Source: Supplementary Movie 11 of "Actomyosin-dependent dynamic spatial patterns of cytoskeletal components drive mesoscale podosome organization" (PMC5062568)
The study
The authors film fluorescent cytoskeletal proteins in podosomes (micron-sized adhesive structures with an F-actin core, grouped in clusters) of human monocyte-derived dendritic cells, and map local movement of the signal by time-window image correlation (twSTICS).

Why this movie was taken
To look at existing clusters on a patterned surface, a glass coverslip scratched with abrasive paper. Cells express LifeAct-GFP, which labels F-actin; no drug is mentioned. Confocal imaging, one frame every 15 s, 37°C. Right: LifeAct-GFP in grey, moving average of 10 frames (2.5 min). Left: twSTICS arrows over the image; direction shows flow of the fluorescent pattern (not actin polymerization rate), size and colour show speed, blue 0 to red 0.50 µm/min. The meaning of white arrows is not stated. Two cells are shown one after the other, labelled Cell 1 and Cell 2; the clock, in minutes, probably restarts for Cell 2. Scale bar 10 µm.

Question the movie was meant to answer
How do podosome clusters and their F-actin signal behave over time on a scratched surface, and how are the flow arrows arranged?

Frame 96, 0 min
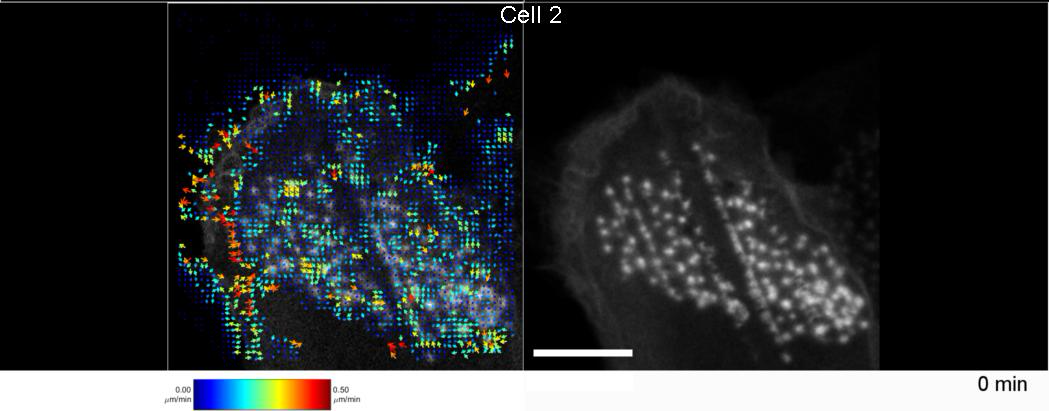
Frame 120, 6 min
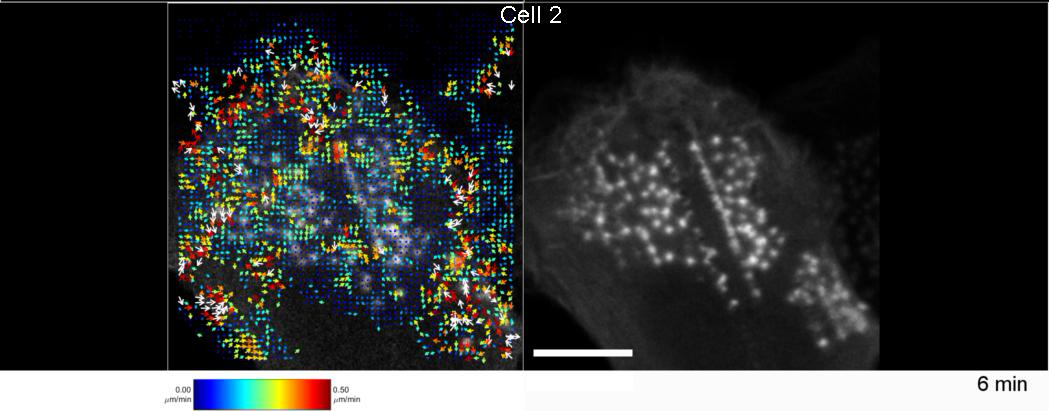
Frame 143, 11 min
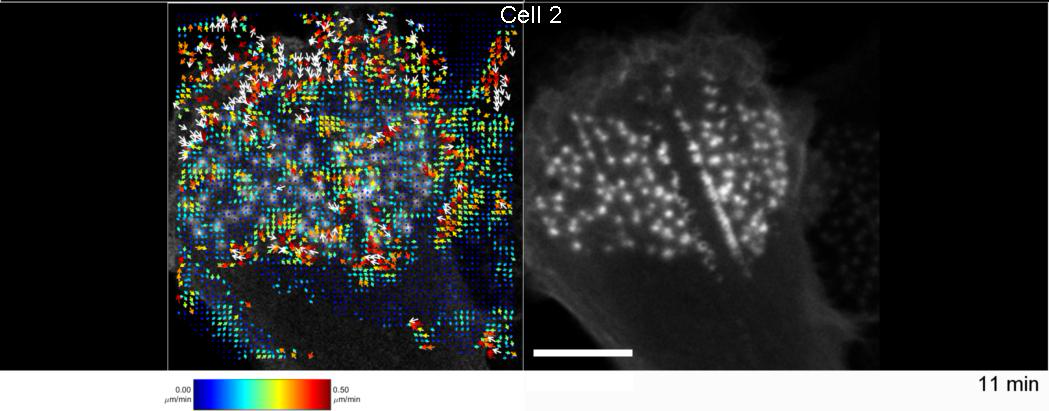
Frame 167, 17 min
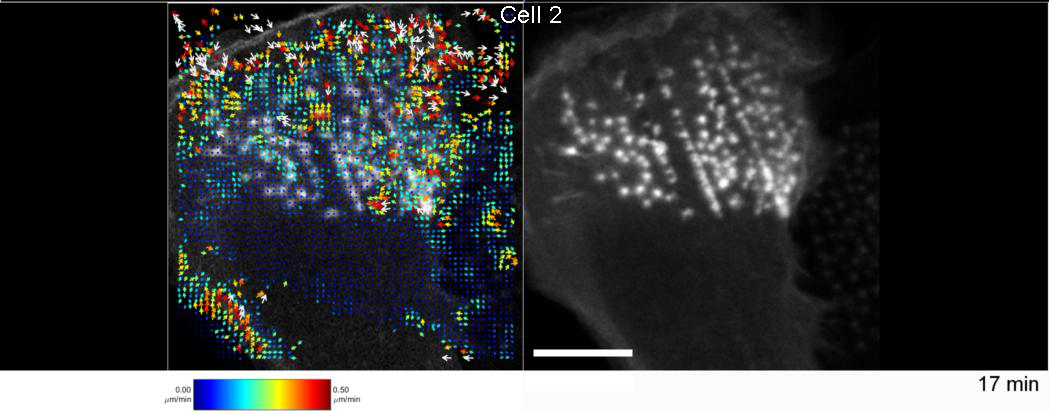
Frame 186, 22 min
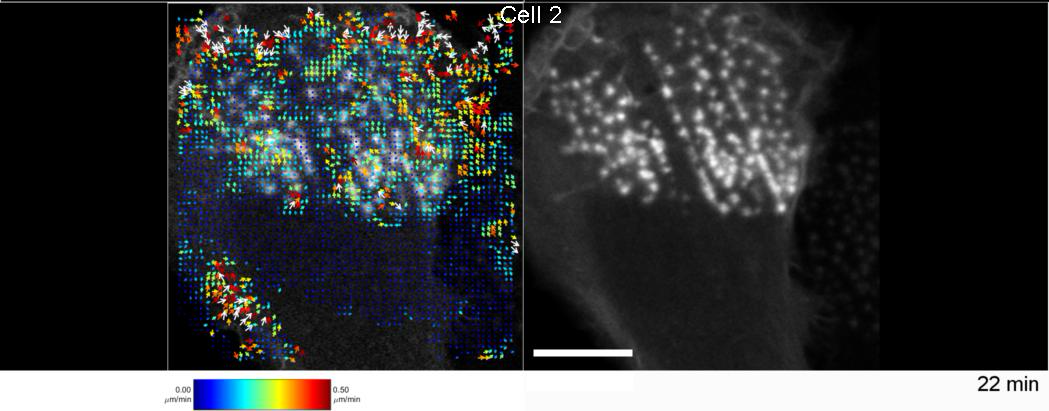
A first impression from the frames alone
Podosome lines outlast the podosomes: cores come back on the same fixed lines 10-15 µm away, and one corridor stays empty. Seen: the long row keeps its line and angle while its ends gain and lose cores. After the end group vanishes (about 6-8 min), new cores behind the lamella form files on the same lines (9-11 min), and a clear second row appears there by 16-17 min. The corridor, about 3 µm wide, stays almost free of cores on one side of the long row throughout. Known: scratches align podosomes in fixed dendritic cells (PMC6113363). Inference: the memory lies in the substrate rather than the cytoskeleton, and the corridor is a groove whose edges favour assembly and whose floor is out of reach. The corridor is one-sided, since cores crowd the row's other flank, which argues against simple depletion of actin regulators by the row.

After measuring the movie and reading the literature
Podosomes keep using the same fixed lines
In one immune cell moving over scratched glass, podosomes (tiny actin feet) are lost and replaced but keep forming on the same fixed lines, and one strip about 2 µm wide between two lines stays almost empty, possibly because it lies over a scratch.

Dendritic cells grip glass with podosomes, short-lived actin-cored feet grouped in clusters. On scratched glass many line up in rows. The first reader proposed that rows outlast their cores, that cores return on the same lines, and that a bare corridor marks a groove. No image of the glass under Cell 2 exists, so the groove cannot be tested here.

The rows are confirmed. In Cell 2 one angle fits all frames, and 5 of 5 rows tracked share a slow 0.6 µm shift, as stage drift would give. With that removed they hold still while the cluster travels 10-15 µm along them. On one line the end group vanishes by about frame 125; new cores begin near frame 122 on another stretch and spread both ways. Core profiles from non-overlapping areas match at the row angle (0.76) and poorly elsewhere. Cell 1 also keeps its lines (0.83). These cores do not return to old spots: a moving cell meets more of the same line, so 'memory' is too strong. Movie 12 does test it: in the one cell measured, rows return on their lines after nocodazole. Scratches are not sufficient: the bottom cell of Movie 2 lies over them without lasting rows.

The corridor is real in Cell 2 but was seen in only 1 of 2 cells. A 1.9 µm strip holds 0.63 cores per frame against 13-14 beside it and stays within 0-5% of the median strip throughout; Cell 1 has nothing comparable (36-60%), and flat Movie 6 gives 54%. It is not one-sided: a weaker row borders its far edge, which fits two edges of one scratch. In Movie 2 a narrower strip lies over a dark scratch line between two rows, but it is no emptier than narrow strips on flat glass in Movie 9, which late on even has a wholly empty one. Its support is position, not emptiness. Diffuse actin in the corridor is not reduced, so a floor out of reach is unsupported.

Little is new. The authors report that scratches guide clusters and nucleate podosomes, and their overlay shows persistent lines. The nearest other paper opened, from fixed cells, reports alignment with cores perhaps protruding into scratches. What remains is drug-free re-use of one line elsewhere along it, and one stable core-free strip, in one cell. Registered height imaging and z-stacks would settle the cause.

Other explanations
1. Intracellular actin cable or other template moving with the cell. Against: rows neither rotate nor shift with the cluster beyond a shared 0.6 µm; in Movie 12 lines return after podosome loss (1 cell measured). A cable outlasting nocodazole is not strictly excluded. About 5%.
2. The row depletes actin regulators, leaving the corridor. Against: the main row's other flank is crowded (13.3 cores per frame) and the corridor has rows on both sides. About 5%.
3. Corridor is an out-of-focus groove floor with hidden cores. For: single optical section. Against: high-pass SD 2.9-5.1 against 22 in the flank and no loss of diffuse signal; weak, since blurred cores would also look smooth. About 20%, a sub-case of the scratch explanation.
4. Chance gap in the cluster. For: flat clusters can have empty strips (Movie 9 late). Against: it keeps the row angle and place for 22 min while cores turn over. About 10%.
5. Altered chemistry or debris rather than height: cannot be distinguished here; about 15%.

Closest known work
Nearest: PMC5062568 itself (opened, passages and Figs 1 and 5): lines persist and scratches nucleate podosomes, including after drug washout. Left as new: drug-free use of one line at a stretch some 10-15 µm away (1 line, 1 cell), and the measured empty strip (1 cell).
PMC6113363 (opened by passages): fixed dendritic cells on scratched glass; podosomes align and associate along scratches, and cores may protrude into the scratch. Differs: no time course and, in the passages read, no core-free floor. Cores protruding into scratches speak against 'floor out of reach', unless wide scratches differ.
The group's earlier geometry-sensing paper (reference 16) did not turn up in the search and was not read, so the edge effect may already be described there.
PMC10202956 (not opened, abstract): model of podosome waves; no scratches or fixed lines mentioned there.
PMC10427406 (not opened, abstract): macrophage podosomes enriched on non-adhesive gaps; a caution about equating non-adhesive strips with podosome-free ones.

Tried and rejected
A first overlay suggested the long row jumped by several µm; the kymograph showed only 0.6 µm of shared drift. Movie 12 correlation at zero lag was negative because drift of about 12 px was not allowed for; repeated with wider lags. Two attempts to time complete dissolution in Movie 12 by bright pixels or core counts failed on edge texture, so dissolution rests on images. No dark corridor stripe was found in diffuse actin below the cluster. A search for wide empty strips in Movie 11 Cell 1 found none beyond the flat control of Movie 6 early on (60% against 54% of median), and 36% later. The emptiest-strip measure is not specific alone: Movie 9 flat, late, also gives empty strips, which I did not trace.

